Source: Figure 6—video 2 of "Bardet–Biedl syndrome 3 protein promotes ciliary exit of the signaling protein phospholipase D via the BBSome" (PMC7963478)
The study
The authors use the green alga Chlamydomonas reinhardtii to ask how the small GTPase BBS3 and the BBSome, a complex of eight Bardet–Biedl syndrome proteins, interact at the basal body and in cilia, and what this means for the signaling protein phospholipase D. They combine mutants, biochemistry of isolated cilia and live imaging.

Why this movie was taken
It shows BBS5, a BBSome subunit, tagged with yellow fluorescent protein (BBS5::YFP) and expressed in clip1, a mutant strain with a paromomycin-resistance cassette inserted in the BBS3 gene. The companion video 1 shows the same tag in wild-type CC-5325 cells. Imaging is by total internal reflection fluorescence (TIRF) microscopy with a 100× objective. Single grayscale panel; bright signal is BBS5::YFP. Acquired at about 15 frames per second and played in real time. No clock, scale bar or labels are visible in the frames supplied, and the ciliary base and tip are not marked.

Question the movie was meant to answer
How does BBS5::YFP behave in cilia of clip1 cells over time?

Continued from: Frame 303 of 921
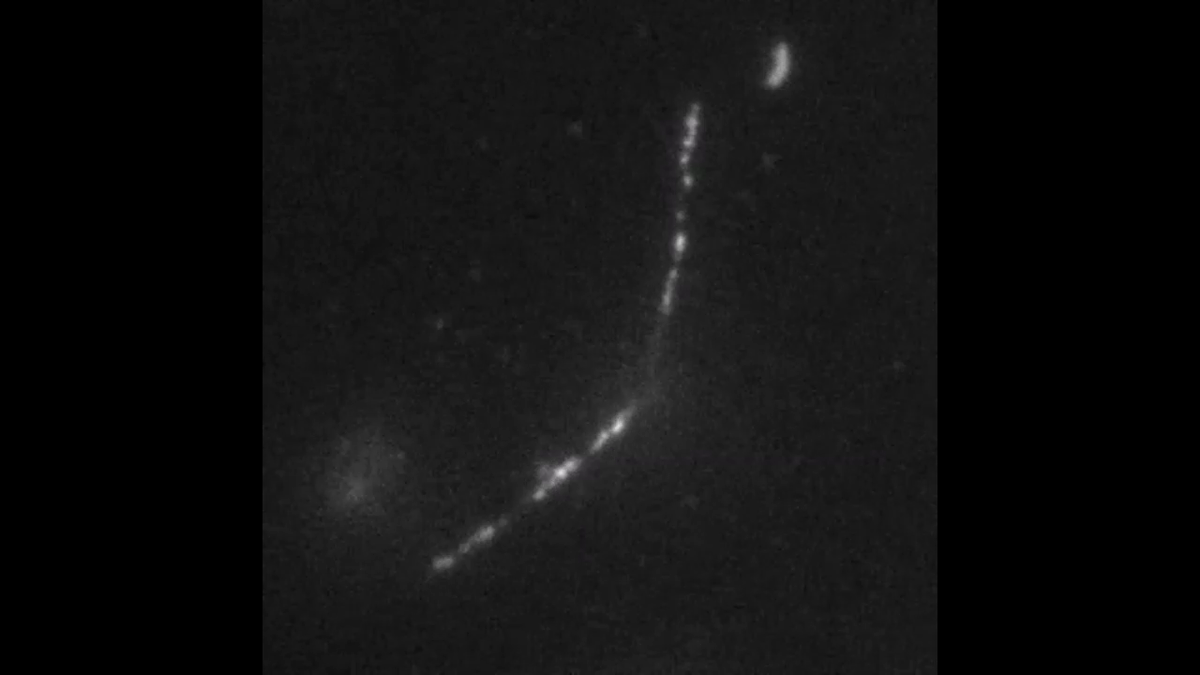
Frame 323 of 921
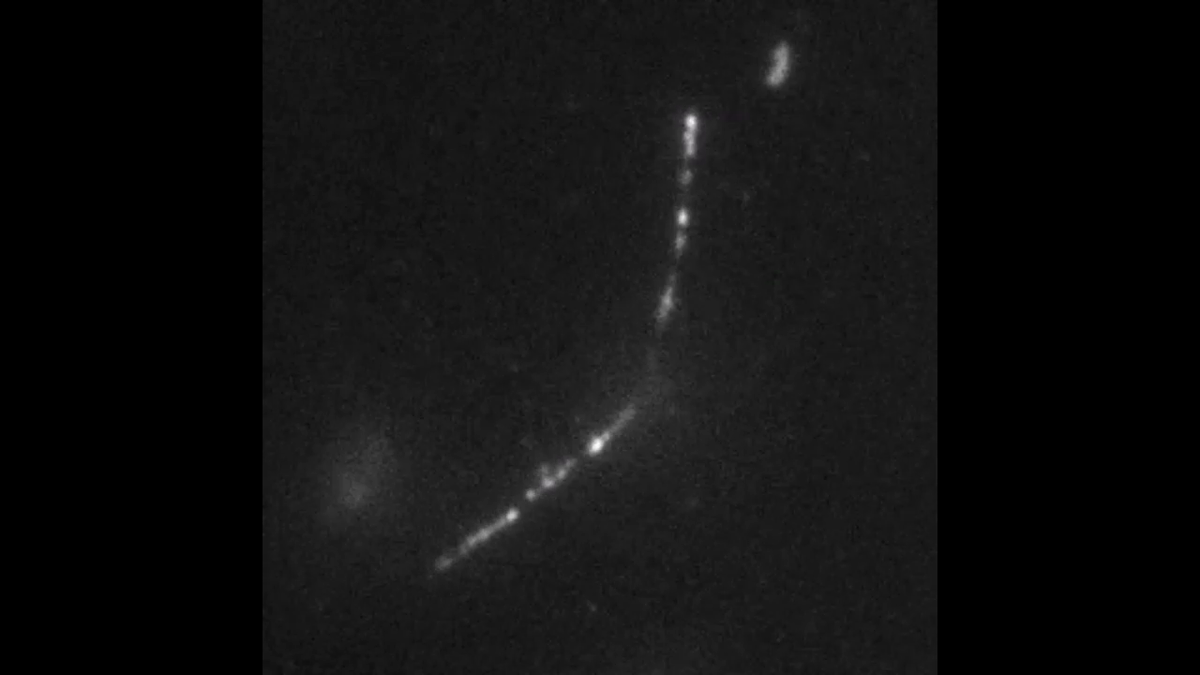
Several BBS5::YFP clusters move tipward together in both clip1 cilia, so directional IFT-linked transport continues in parallel despite the BBS3 lesion. On the knobbed arm, the bright patch near the bend advances by roughly a tenth of the arm, slowly and then more evenly, without breaking up. A punctum already past the knob covers about an eighth and joins the distal stretch. Their similar rates suggest separate trains driven by the same motor, kinesin-2. The intervening signal thins into beads and a gap opens behind the knob, again arguing against trapping there.

On the knobless arm, a bright cluster also advances by about a tenth, with another behind it, while BBS5 collects nearer the bend, perhaps as fresh supply. Its tip condenses into a brighter spot, as arrivals would produce.

The knobbed arm's tip spot fades during the interval, so the BBS5 delivered there does not stay long or is not held near the glass. Departure on dynein-1b or membrane lifting could explain this, because no return run can be followed in so short an interval.

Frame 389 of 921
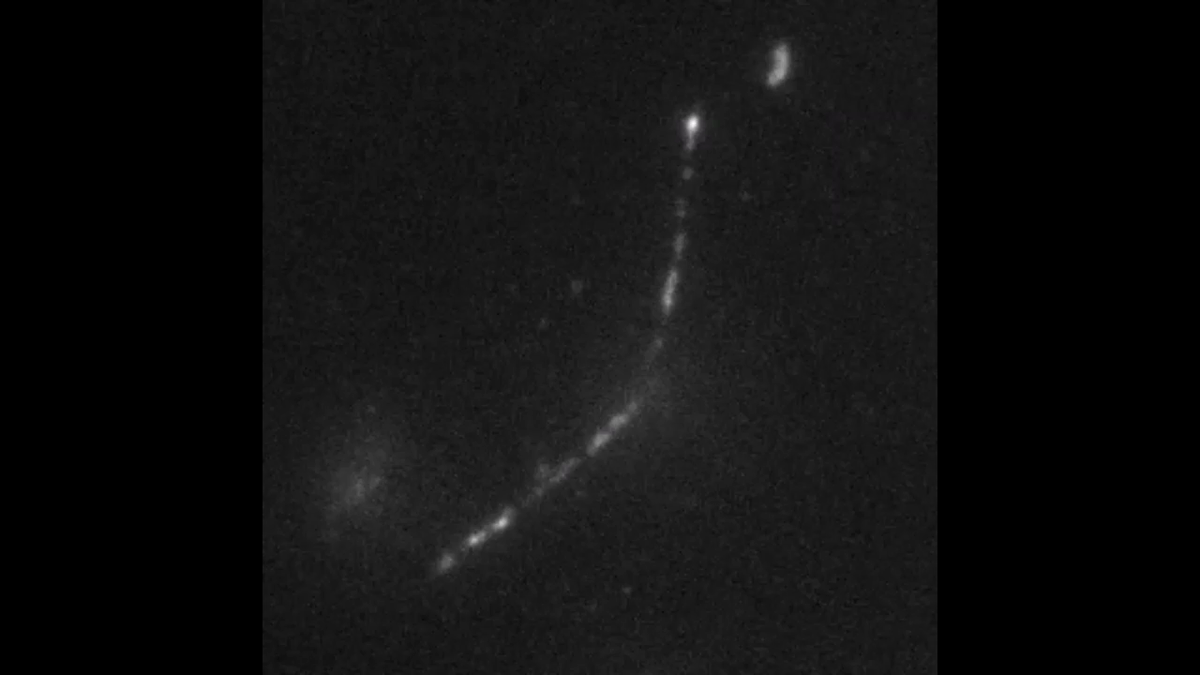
BBS5::YFP now makes long, nearly uninterrupted runs along both clip1 cilia, strong evidence that this subunit stays coupled to anterograde IFT despite the BBS3 lesion. The bright cluster near the bend on the knobbed arm travels about two-fifths of the arm, brightening as it passes the knob without stopping, and the cluster ahead of it reaches the far end. On the other arm, a cluster covers about a third of the length, slows near the end and merges with the tip spot. Both arms carry them at nearly the same rate as the earlier outgoing clusters. Fainter BBS5 refills the region near both bases, so supply continues.

Return is also visible. On the knobbed arm, a bead runs from the knob region back through the patch near the bend, covering about a fifth of the arm while the bright cluster moves the other way. On the knobless arm, a faint bead probably moves baseward across the distal gap as the bright cluster nears the tip. Dynein-1b is the expected motor. The weak tail and bead just baseward of the tip after the merger remain ambiguous, since a dim lagging cluster could look the same.

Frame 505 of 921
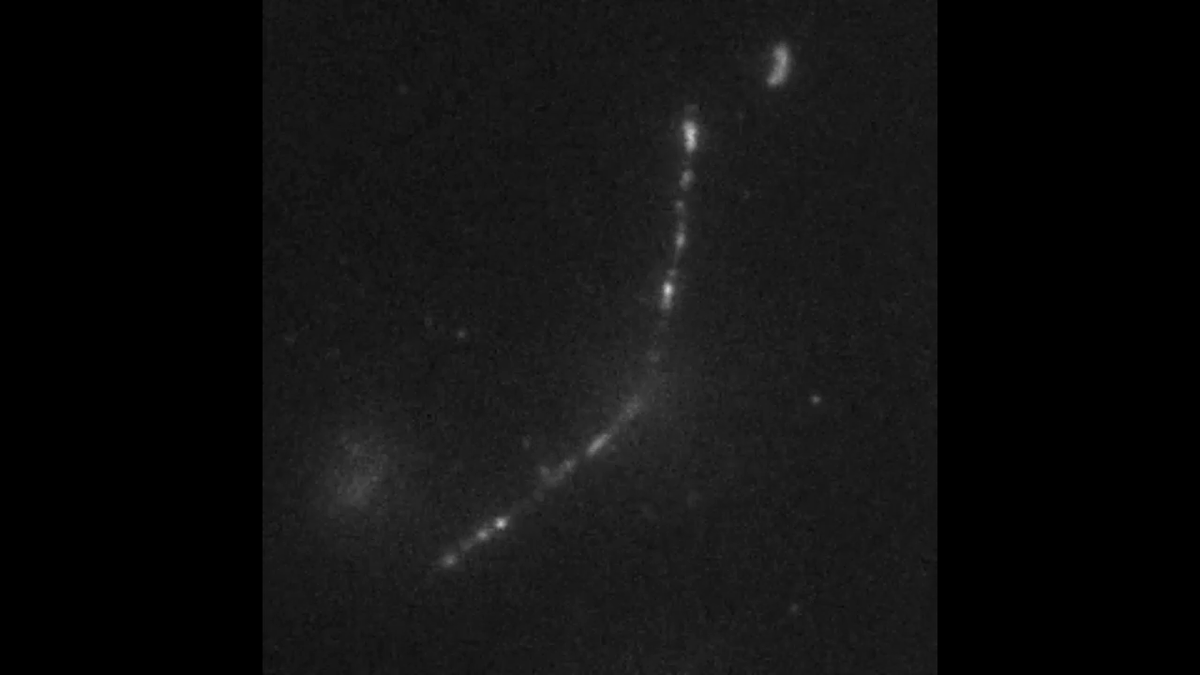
BBS5::YFP keeps running between base and tip in both directions in the clip1 cilia. On the knobbed arm, the bright cluster completes its run to the far end, and another leaves the region near the bend, passes the knob and covers just over half the arm in about 95 frames, at the steady rate kinesin-2-driven transport without stalling would give. Early on, the returning bead from the previous interval continues almost to the bend, a traceable approach to the base. Later a second bead leaves the outer part of this arm and moves baseward by more than a quarter of its length.

On the other arm, a bead leaves the tip pool and crosses the dark distal gap toward the bend, also covering about a quarter of the arm and moving faster than outgoing clusters. This is good evidence for dynein-1b-driven return from the tip region. The gap then refills from the baseward side as outgoing beads spread toward the tip. A bright spot near the bend creeps slowly outward late in the interval, so trains vary in speed there.

The tip pool persists, shifting slightly baseward at first, while a small bead appears beyond it and fades. The tip spot therefore lies just short of the true end, probably where arriving trains are remodelled.

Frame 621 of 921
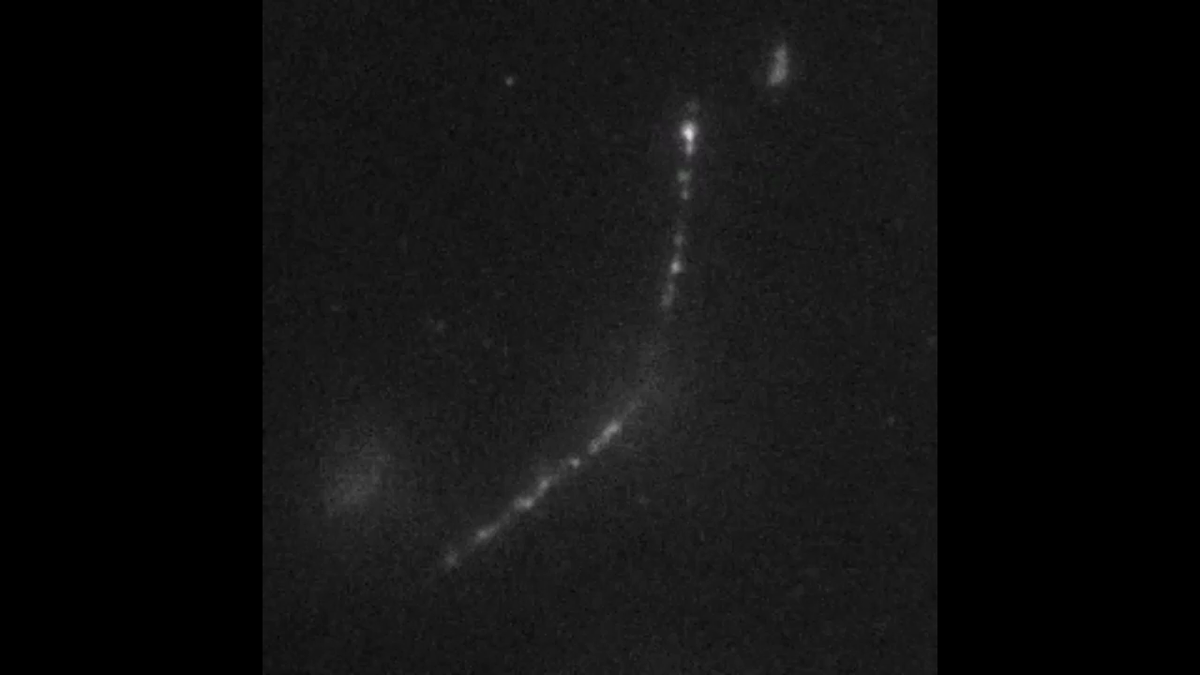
Fresh BBS5::YFP clusters keep entering both clip1 cilia and following the same route, which favours successive IFT trains over a lasting pool near the bend. On the knobbed arm, a cluster appears at the base, advances slowly at first, then splits and continues past the knob, covering just over half the arm in about 100 frames. The later steps are about one and a half times faster. Another piece follows behind, and a second spot appears at the starting position late in the interval and sets off the same way. Slow early travel may reflect crowding or incomplete kinesin-2 engagement.

On the other arm, the innermost bright cluster moves tipward after a slow start, and another replaces it and also leaves. The tip pool condenses, lengthens baseward, breaks into beads and condenses again, as repeated arrival and remodelling would produce.

Some beads are returning. On the knobbed arm, faint BBS5 moves baseward from the outer part toward the knob, covering more than a quarter of the arm until it meets the incoming bright cluster. A similar but weaker trace passes an outgoing cluster on the other arm. Both fit dynein-1b-driven return, though neither can be followed to the base.

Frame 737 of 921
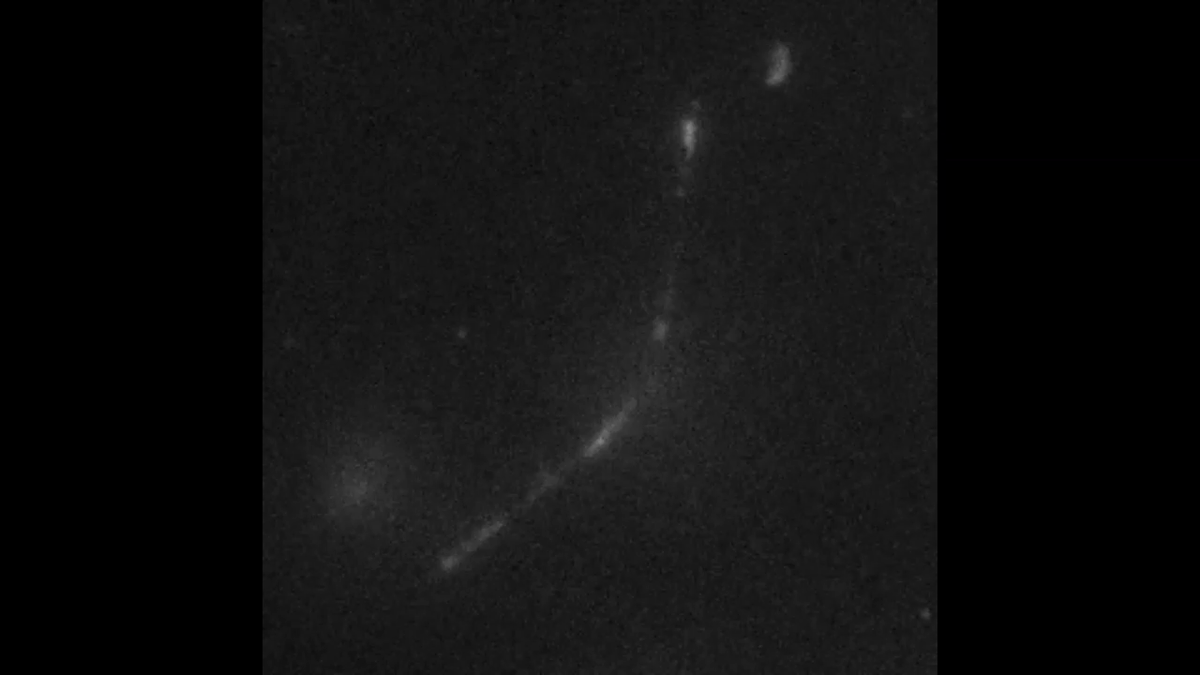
A BBS5::YFP cluster makes the cleanest run yet, showing sustained tipward transport in the clip1 cilium, probably on a kinesin-2-driven IFT train. On the knobless arm, the bright punctum starts near mid-length, moves in nearly equal steps and joins the tip pool, covering about half the arm in roughly 100 frames. A fainter cluster follows at a similar rate and is about seven-tenths of the way out by the end. Another spot leaves the bend near the end, as continued loading would produce.

A second faint cluster travels the other way on the same arm. It appears in the distal gap, passes the outgoing follower and continues toward the bend, covering about a third of the arm. Both keep moving in their own directions, so this is two trains crossing, and dynein-1b is the likely motor for the returning one. The tip pool brightens when the bright cluster arrives, then dims and lengthens. Remodelling is plausible, but both cilia look blurrier then, so defocus may contribute.

On the knobbed arm, a bright cluster runs to the far end and BBS5 then collects there, so this tip pool follows an arrival. Another cluster in the outer part breaks up and part of it moves baseward by about a fifth of the arm.

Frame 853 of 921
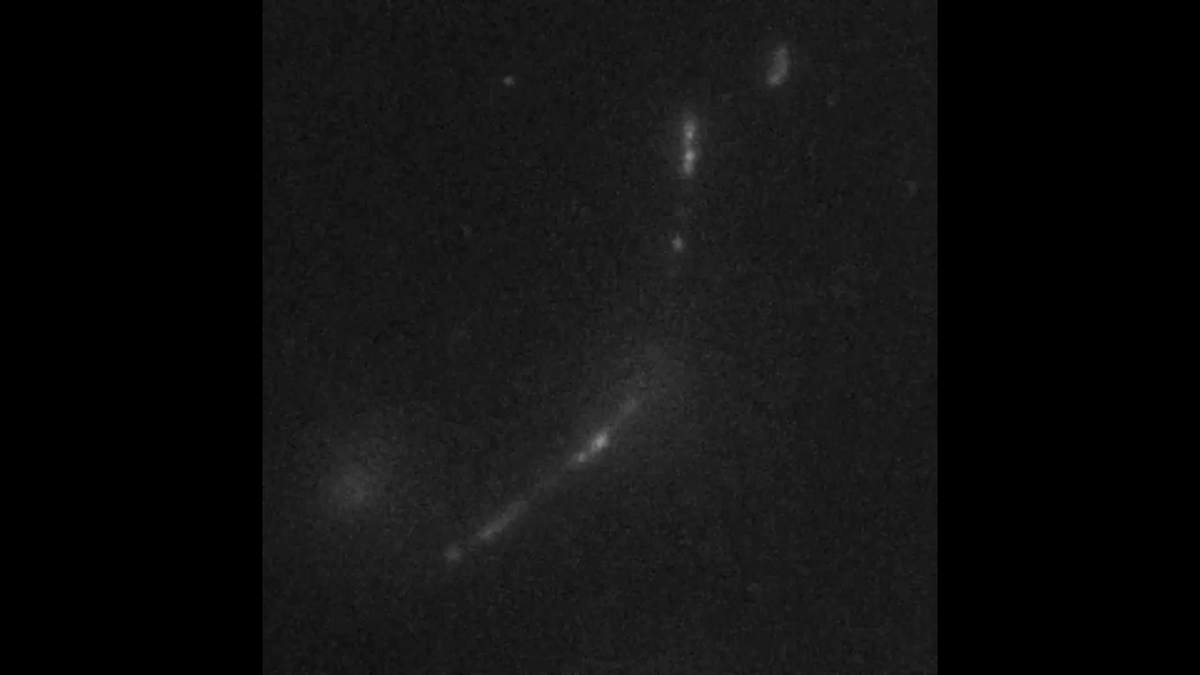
The moving BBS5::YFP material in the clip1 cilia is itself breaking up en route, so a bright punctum is probably several BBSome-carrying IFT trains or pieces travelling close together. On the knobless arm, the punctum near the bend brightens and separates into beads, and its leading pair runs on to join the tip pool. The run covers about three-fifths of the arm at the same rate as earlier outgoing clusters. A trailing bead falls behind, slows near mid-arm and barely moves in the last 18 frames, perhaps from lost kinesin-2 engagement. The basal half behind it darkens without a bright replacement, so loading appears irregular.

On the knobbed arm, a bead leaves the patch near the bend and passes the knob at a similar rate, while the patch remains or is refilled. The end spot persists but dims, favouring a real tip pool over membrane lifting alone. Early in the interval, BBS5 in the outer part of this arm moves baseward by about an eighth of its length, more slowly than earlier returning beads. It probably marks another departure toward the base, but it cannot be followed through the dim middle stretch.

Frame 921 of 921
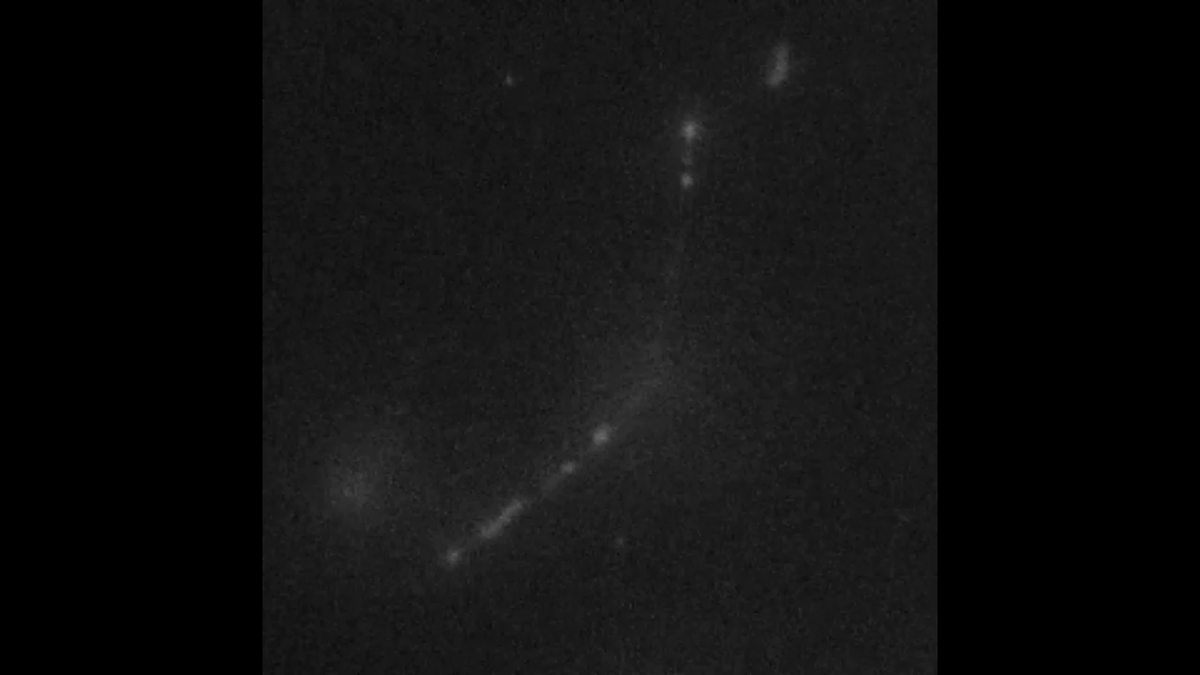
BBS5::YFP is still loading onto and riding tipward IFT trains as the movie ends. On the knobbed arm, the patch near the bend splits into a pair of clusters. The rear one advances in fairly even steps through more than a quarter of the arm in about 57 frames, at the usual outgoing rate. A second cluster follows, and a third late in the interval. The last bright spot near the original position is therefore a replacement, resolving my doubt about whether the patch remained or refilled. The end spot persists.

On the other arm, the lagging bead holds for about 20 frames, dims, then probably moves on through roughly a fifth of the arm toward the tip pool, as if kinesin-2 re-engaged. Thus its pause was temporary. The tip pool repeatedly lengthens and breaks into beads, but the signal is now too dim to follow any of them back.

Normal BBS3 thus appears dispensable for BBS5 entry, anterograde travel and, from the baseward runs seen earlier, at least some retrograde travel. Whether those trains carry a whole BBSome, and whether they still export phospholipase D, is not shown here.

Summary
Chlamydomonas cilia exchange protein with the cell body on IFT trains, and in this clip1 cell BBS5::YFP behaves as cargo of those trains in both directions. Two arms of similar length, probably the two cilia of one cell, meet at a dim bend that is probably the base. Clusters moved away from the bend throughout, on both arms, in long runs at nearly constant speed: over half an arm by frames 287, 505, 731 and 853. New clusters kept starting near the bend, which points to repeated loading. Fainter and fewer clusters moved back from the outer cilium, often crossing outgoing ones. The clearest went from near one end cluster through more than two-fifths of the arm by frame 85, and from the knob region of the other arm nearly to the bend at frames 367–407. Most well-supported returning clusters were faster than the outgoing ones, by about 1.3 times in the median. Kinesin-2 and dynein-1b are the expected motors but were not labelled. Some bright patches and gaps stayed in place while clusters brightened or dimmed as they passed, so these largely reflect how close the membrane lies to the glass. Signal in the cilia fell by roughly 80–85% and in a bright fleck outside the cell by about half, so bleaching contributes, and late return is harder to see.

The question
The movie answers the question well for this cell. BBS5::YFP is present in clip1 cilia (frame 1), moves tipward repeatedly (runs ending at frames 287, 505, 731 and 853) and moves baseward too (frames 27–85, 111–145, 367–407 and 419–463). The wild-type companion shows the same two-way pattern at similar speeds per frame. The disrupted BBS3 gene therefore does not abolish entry, outward transport or return of this subunit, provided clip1 lacks functional BBS3. No single cluster was followed from base to tip and back, and one mutant cell cannot show whether amount, frequency or exit from the cilium are normal. Nor does the movie show whether phospholipase D is still carried out.

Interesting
1. BBS5 stays near one tip throughout, and gathers at the other after bright clusters arrive. In other Chlamydomonas cilia, IFT trains dwell, split and mix at the tip before returning (PMC5662288), so slow remodelling is a likely cause; extra retention without BBS3 is another. I am confident of the pool but not its cause. Bleach the tip and measure recovery, comparing clip1, rescued and wild-type cells.

2. Outward speed would be about 1 µm/s at 15 frames per second, below the 1.98 µm/s reported for BBS2::GFP in control cells (PMC5703605). But two companion movies store every camera frame twice. If this file does too, it lasts about 31 s and the speed is 1.7–2.1 µm/s for 10–12 µm cilia, which is normal. I think that is the likelier reading, and the match to wild type agrees. A calibrated scale and timestamps would settle it.

3. Bright clusters split, and some pieces pause and resume (frames 775–921). They may be several trains travelling together, or BBSomes exchanging between trains. I am moderately sure of the splitting. Two-colour imaging of BBS5 with an IFT protein would show whether trains separate or cargo detaches; labelling another BBSome subunit would test whether the complex stays together.

